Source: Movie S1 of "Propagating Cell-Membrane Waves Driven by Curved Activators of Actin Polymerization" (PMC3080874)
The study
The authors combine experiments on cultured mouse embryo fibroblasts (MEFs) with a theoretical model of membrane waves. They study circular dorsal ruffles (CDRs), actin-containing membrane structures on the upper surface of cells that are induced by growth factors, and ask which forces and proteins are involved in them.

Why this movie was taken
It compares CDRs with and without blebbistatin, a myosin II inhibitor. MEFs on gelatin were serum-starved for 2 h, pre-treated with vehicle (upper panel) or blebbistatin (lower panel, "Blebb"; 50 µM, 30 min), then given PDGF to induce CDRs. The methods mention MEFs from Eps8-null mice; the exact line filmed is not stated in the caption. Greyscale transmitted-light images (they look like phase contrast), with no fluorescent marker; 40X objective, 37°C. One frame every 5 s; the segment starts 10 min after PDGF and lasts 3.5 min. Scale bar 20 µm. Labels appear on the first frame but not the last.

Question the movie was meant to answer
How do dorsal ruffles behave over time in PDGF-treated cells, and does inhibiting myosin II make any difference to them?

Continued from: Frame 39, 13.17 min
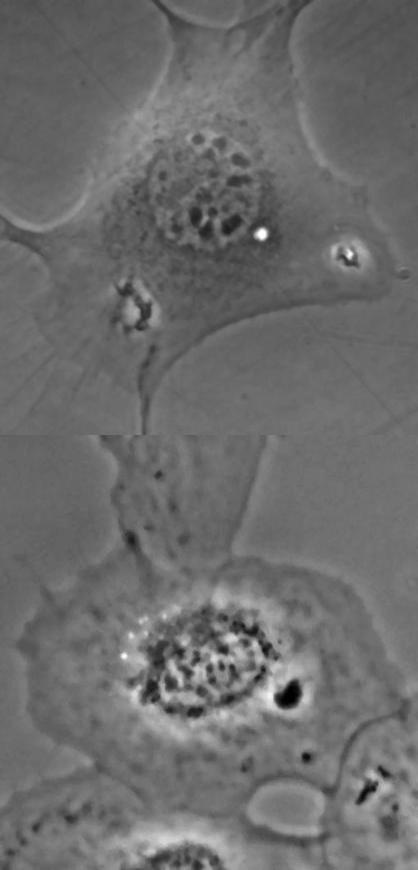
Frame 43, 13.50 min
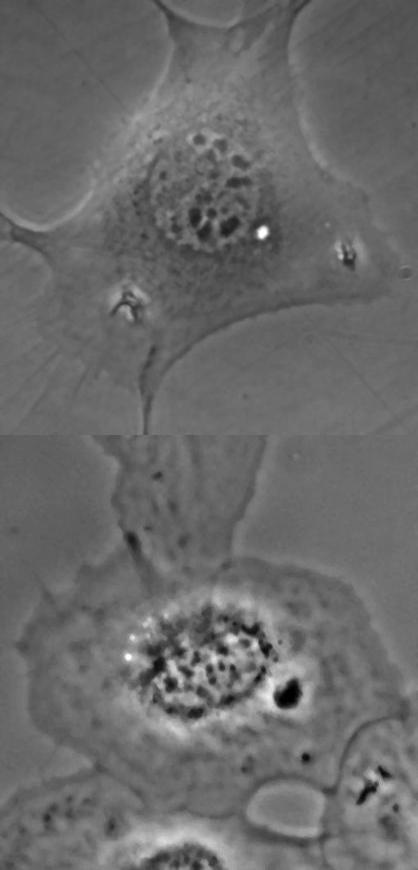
The vehicle-treated cell is now dismantling its two closed CDRs. Over 20 s, the second ruffle's crumpled cluster draws its folds together into a thick branch, which then thins to a few fine, forked folds; its bright interior narrows to a strip under the fork. The first ring's knot shrinks to short dark strips, and its brilliant centre largely fades, so that brightness came mostly from crowded or tilted membrane. A small round point brightens at the knot's edge, however, and a fainter one sits just outside the ring, so vesicles may have been left here too. Probably actin disassembly is now letting the gathered membrane flatten.

The blebbistatin-treated cell forms no new ring; only scraps at its nuclear edge rearrange, so its ruffle's disappearance holds. The bright point there persists and moves nearly 1 µm toward the nucleus, as macropinosomes are known to do, but its content remains unproven. A treated neighbour still carries its row of dark beads.

Across this movie, CDRs remodel, move inward and decline in both main cells, arguing against a strict need for myosin II contraction. The more coherent, tighter collapse under vehicle is only suggestive.

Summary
PDGF signalling is known to drive Arp2/3-dependent actin assembly under the dorsal membrane. This raises folds that can join into CDRs, which expand, reverse, contract and leave macropinosomes (PMC5481797). Ruffles were already present at 10.00 min, so initiation was not seen.

The vehicle-treated cell had a nearly closed ring by 10.50 min and a beaded second arc from about 10.25 min, which briefly became a full oval at 11.67 min. Both broke and re-formed in sectors while shrinking. The first held about 200 µm² until 10.67 min, halved by 11.42 min and was a compact cluster by 12.17 min; the second collapsed from about 12.75 to 13.17 min. Small remnants were still flattening at 13.50 min.

The blebbistatin-treated cell carried a patchy ring beside its nucleus. Its outer arc first expanded, from roughly 115 to 155 µm² by 10.50 min, then contracted in steps to about 70 µm² at 11.67 min. It stepped back outward by up to 1 µm at 11.83 min, fragmented after 12.17 min and was gone by about 13.17 min, leaving small bright points, probably macropinosomes. Individual folds changed within 5 s in both cells, probably through local actin turnover, although tilting folds also change phase contrast.

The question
The movie answers this partly. CDRs behave as dynamic, self-renewing folds that shift sector by sector, travel inward and decline within minutes (vehicle: 11.00, 12.17 and 13.50 min). The blebbistatin-treated ring also expands, closes and disappears (10.50, 11.00, 11.67 and 13.17 min). Between 10.50 and 11.67 min each ring lost a little over half of its area, so closure was not visibly slower under the drug. Strong myosin II contraction therefore seems unnecessary for maintaining, moving or ending CDRs, assuming the drug worked; formation was not filmed. The vehicle rings stayed more coherent and collapsed more tightly, but with one main cell per condition, different ring positions and unknown starting times, this cannot be assigned to myosin II. Speed, frequency and lifetime need many cells.

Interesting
1. One vehicle-treated cell carried two CDRs in separate lobes, closing at different times. This could mean local control by membrane, receptors or actin regulators rather than a cell-wide clock. The asynchrony is clear; the cause is a guess. Imaging PI3K-lipid and actin reporters, or activating Rac locally, would test it.

2. The blebbistatin-treated ring expanded, reversed near 10.50 min, and stepped briefly outward again around 11.83 min. Its front may be repeatedly rebuilt, as in an actin wave, rather than tightened like a purse string; a later study also judged the wavefronts in this movie locally unstable (PMC4289068). The expansion is clear; the 11.83 min back-step is small and fold tilt could mimic some of it. Fast three-dimensional imaging of actin and membrane, with Arp2/3 inhibition, would test this.

3. Round bright points appeared one after another along the blebbistatin-treated cell's nuclear edge as the ring withdrew (the last two from about 11.8 and 12.9 min). If they are macropinosomes, a patchy ring can still internalise fluid without strong myosin II contraction. Their appearance is clear; their content is a guess. A fluid-phase dye would test it.

4. Dark folds on a vehicle-cell margin away from both rings faded mostly by 11.00 min, while the CDRs were active. Peripheral and dorsal ruffles might compete for actin regulators or membrane. The fading is clear, but the link is speculative, because peripheral ruffling may simply decline after PDGF. Comparing margins in cells with and without CDRs would separate these.

